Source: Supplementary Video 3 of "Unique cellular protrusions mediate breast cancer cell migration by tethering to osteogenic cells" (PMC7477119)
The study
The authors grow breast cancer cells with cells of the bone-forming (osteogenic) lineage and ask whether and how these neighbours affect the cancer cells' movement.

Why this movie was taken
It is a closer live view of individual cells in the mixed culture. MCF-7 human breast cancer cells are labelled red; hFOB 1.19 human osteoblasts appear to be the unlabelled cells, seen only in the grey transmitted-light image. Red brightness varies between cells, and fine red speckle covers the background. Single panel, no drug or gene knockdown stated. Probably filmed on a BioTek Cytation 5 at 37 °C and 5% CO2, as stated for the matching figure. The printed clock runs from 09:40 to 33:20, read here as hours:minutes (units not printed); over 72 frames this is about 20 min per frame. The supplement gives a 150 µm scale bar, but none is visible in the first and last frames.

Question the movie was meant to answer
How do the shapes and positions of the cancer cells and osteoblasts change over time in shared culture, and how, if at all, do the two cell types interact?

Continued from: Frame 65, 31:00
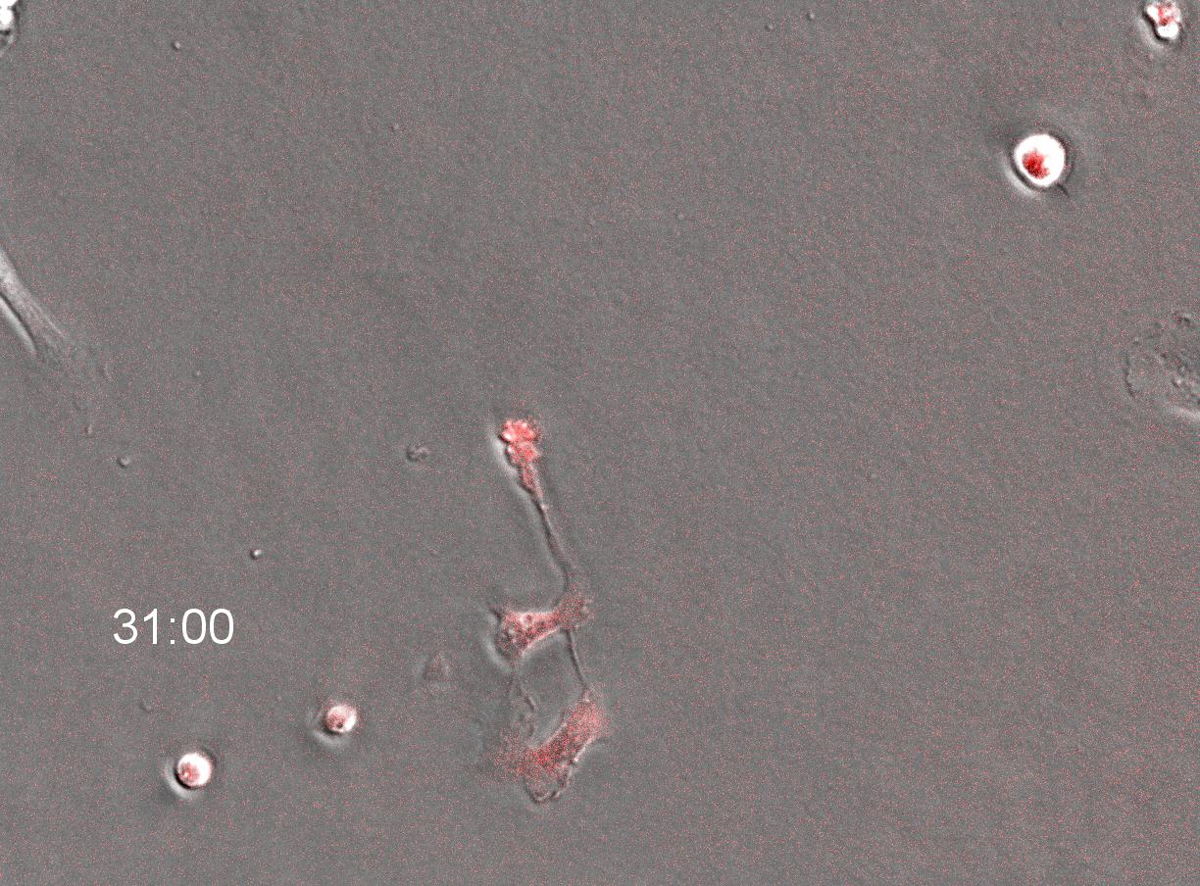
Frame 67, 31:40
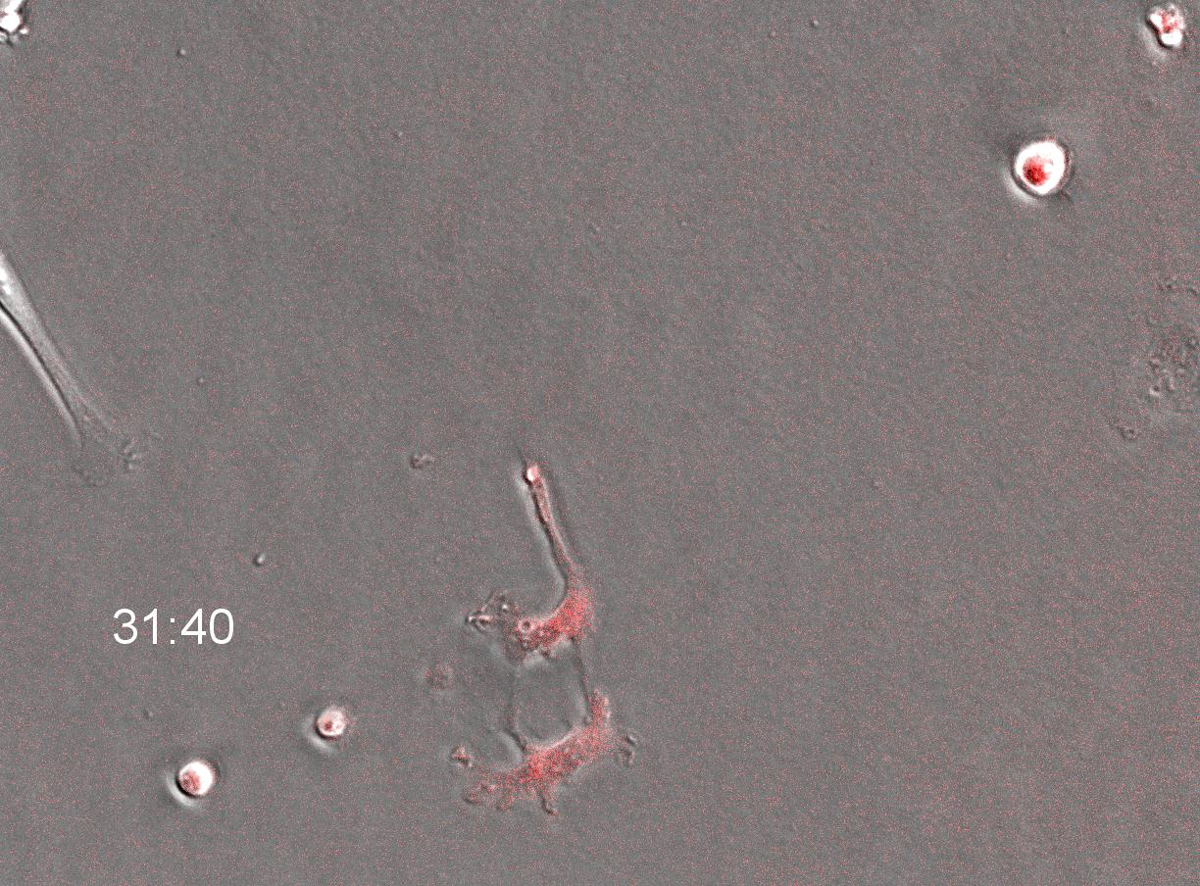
The upper daughter reabsorbs most of the contents of its freed process, supporting the process's identity as a daughter-derived protrusion. The lumpy mass smooths into a rod by 31:20. By 31:40 the process has thinned and shortened only slightly, keeping a small knob at its tip, while the daughter's body becomes thicker and more strongly labelled at its base. Cytoplasm and membrane probably flow back as cortical tension relaxes; the lingering tip suggests residual adhesion. The daughter meanwhile pushes a ruffled protrusion from its opposite end, perhaps using actin or membrane released from the process.

The presumed osteoblast extends farther back toward the daughters, ending in a thin fan by 31:40. This supports its former rear becoming a front, though without contact the cue remains unknown.

The lower daughter spreads broadly with a spiky margin and keeps both strands to its sister. A bulge appears on one strand at 31:20 and is gone by 31:40, so this link may also carry material.

The isolated MCF-7 cell stays round without cleavage, now longer than the earlier division took, making mitotic arrest, detachment or death more plausible.

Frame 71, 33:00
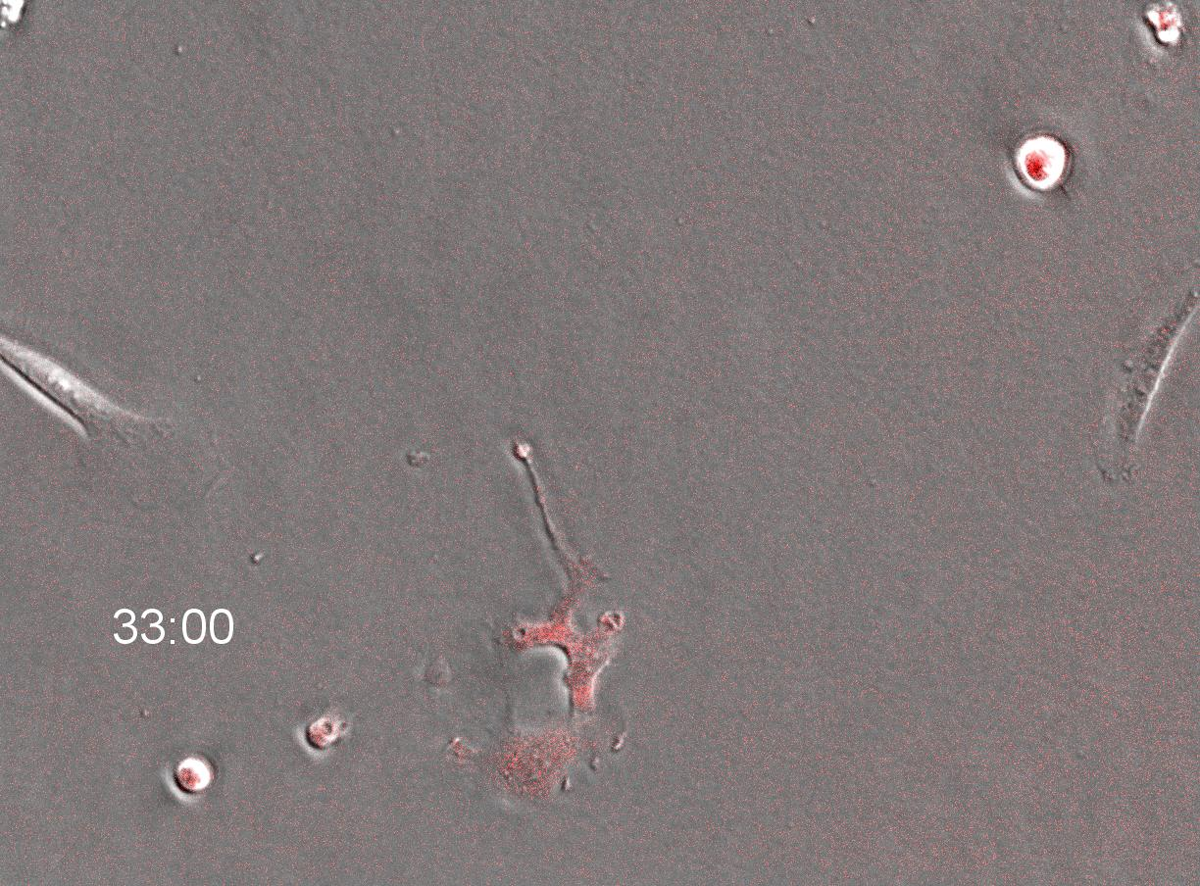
The upper daughter goes on emptying its old process and redirects itself toward its sister. A labelled lobe at the end opposite the process's base swells at 32:00 and withdraws by 32:20. Ruffles then gather on the other flank, and by 33:00 a thick labelled arm reaches along one sister strand almost to the lower daughter. Probably Rac-driven actin assembly follows this adhesive link, so strand-guided protrusion needs no osteoblast. The old process loses label and thins to a knob-tipped thread without shortening further, so its tip is probably still anchored.

The lower daughter pulls in its spiky arms and flattens, dimming as it thins, leaving fragments or retraction remnants around it. Its other sister strand fades.

The presumed osteoblast extends a long, thin process toward the daughters by 32:40, then shortens it as its body follows, so it returns without visible contact. The isolated MCF-7 cell remains round without cleavage after three hours, making ordinary mitosis less likely.

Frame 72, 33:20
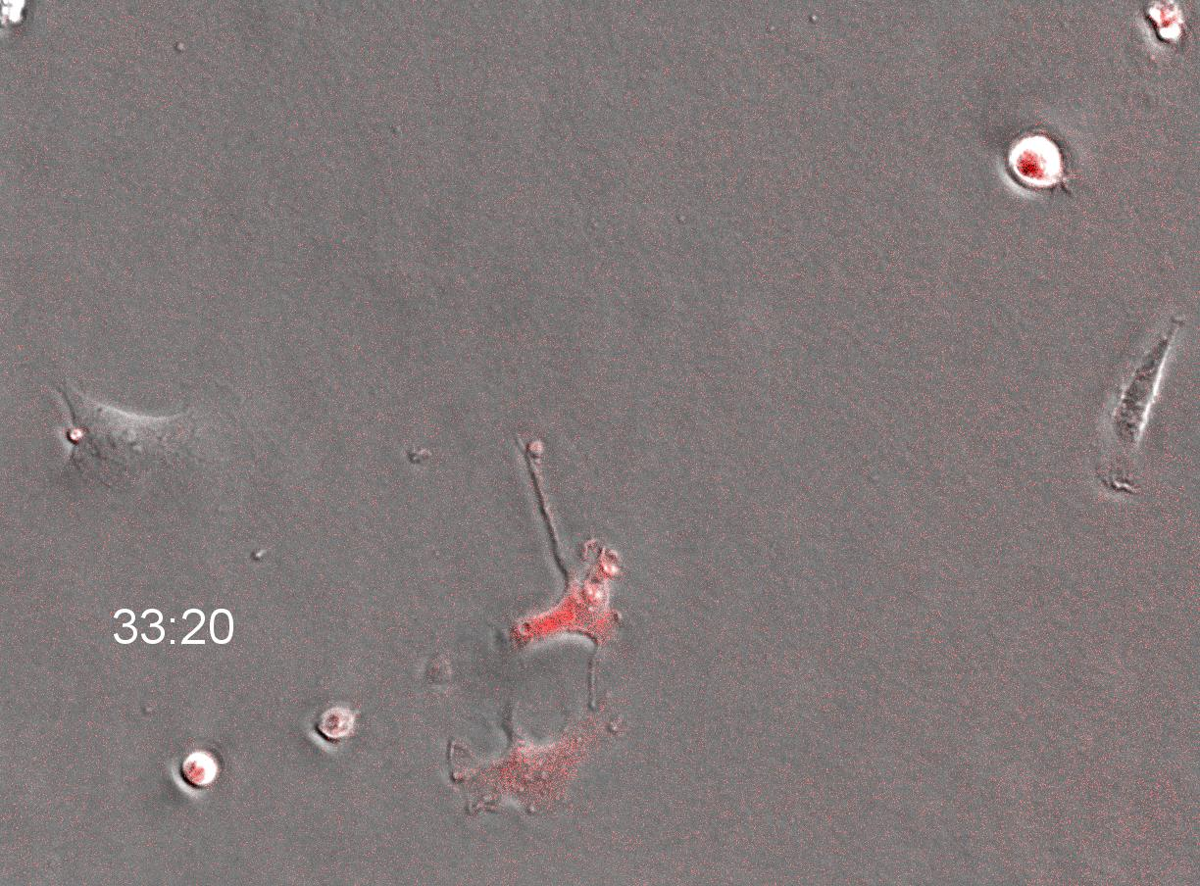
The upper daughter withdraws the arm it had just sent toward its sister, so that redirection was a probe rather than committed migration. Only a thin strand remains along the arm's path, while cytoplasm gathers in the opposite limb, where label is now strongest, and blebs or ruffles crowd the flank away from the sister. Myosin contraction probably emptied the arm while adhesions held the strand. The lower daughter re-spreads with spiky margins and a short process pointing toward its sister. The knob-tipped thread persists, as expected if its tip is anchored.

The presumed osteoblast brings its rear into view and flattens into a broad fan facing the daughters, still without contact. A small labelled particle sits at its rear; this could be a fragment torn from the daughter's process, or debris, so small-scale transfer remains open. The distant spindle cell also pulls in its tail, advancing slightly.

The isolated MCF-7 cell stays rounded, still uncleaved, with short spikes at one edge. The movie therefore ends with repeated, reversible contacts, without proof that osteoblasts direct MCF-7 migration.

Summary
The presumed osteoblast, an unlabelled spindle cell, repeatedly switches front and rear, probably by alternating Rac-driven protrusion with myosin-driven retraction. From 09:40 to 16:00 it approaches and leaves a flat, dimly labelled cell, probably MCF-7. That cell divides by 17:40, and its daughters re-spread by 18:20 from arms kept through mitosis.

From about 19:20 the upper daughter stays attached to the departing osteoblast. A labelled process grows along the osteoblast's tail and docks as a knob at its rear by 21:40. The knob is lost by 22:40 and another docks by 24:20, as bulges arise near the daughter and travel mainly outward, with brief spreading back. The tether shortens slightly before 28:40, then the osteoblast pulls away and stretches its far half by about 40% from 29:20 to 30:20, while a bend, probably a substrate anchor, shields the daughter. The tether lets go by 30:40, and its contents return toward the daughter, leaving a knob-tipped thread. The osteoblast reverses and fans toward the daughters by 33:20.

The other bright MCF-7 cell is round by 23:40. The isolated one reshapes and shifts without visible contact, then stays round from about 30:00. A far cell that was unlabelled while spread rounds at 19:00, then collapses with clear blisters at 23:20, probably dying.

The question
The movie answers partly. It clearly shows reversible contact: touch and withdrawal (09:40–14:00), a long labelled tether (19:20–30:20; see 24:20 and 30:20) and its recoil (30:40–31:00). Between 19:00 and 29:40 the osteoblast moves about nine rounded-cell widths, while the upper daughter's vacuole shifts less than one by 30:20. Contact therefore coincides with extension of a long MCF-7 process, not with obvious travel of the MCF-7 body. This is not a fixed limit: in the companion Video 4 an MCF-7 cell attached by a similar process is carried roughly 100 µm behind an osteoblast. The isolated cell's protrusion and shifting (18:20–24:20) show that touch is not required, but secreted cues may reach it. In Video 1, MCF-7 cells alone advance little, yet form crescents and long threads between cells. MCF-7 cells are also known to adhere to breast fibroblasts in co-culture (PMC3296689), so adhesion to a mesenchymal neighbour is plausible. With one main encounter and identities inferred from label, this movie cannot show that osteoblasts cause or direct MCF-7 migration.

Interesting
First, the daughter's tether carries successive bulges and recoils when released. It could be a contractile protrusion that uses the osteoblast's tail as a track, or one drawn out by osteoblast traction. I am fairly confident that it comes from the daughter, but not of what drives the bulges. A spindle-like swelling also appears on a thread between MCF-7 cells in Video 1, so such swellings may not need osteoblasts, though that one could be a small cell. Membrane and actin reporters, faster imaging, myosin or kinesin inhibition, and laser cutting would test this.

Second, a small labelled particle sits on the returning osteoblast at 33:20. It could be a fragment of the process, engulfed or stuck on, or debris; my confidence is low. Differently labelled membranes, confocal sections and a dye-only control would separate these.

Third, the isolated MCF-7 cell, the other bright MCF-7 cell and the dim labelled cell end rounded or compact without visible cleavage, and a far cell collapses, while the linked daughters stay spread. This could reflect mitotic arrest, death, light or label toxicity, or a survival benefit of contact; round cells also occur among MCF-7 alone in Video 1, so lack of osteoblasts is not needed to explain it. The rounding is clear; its cause is not. Histone and caspase reporters, with unlabelled and single-culture controls, would help.

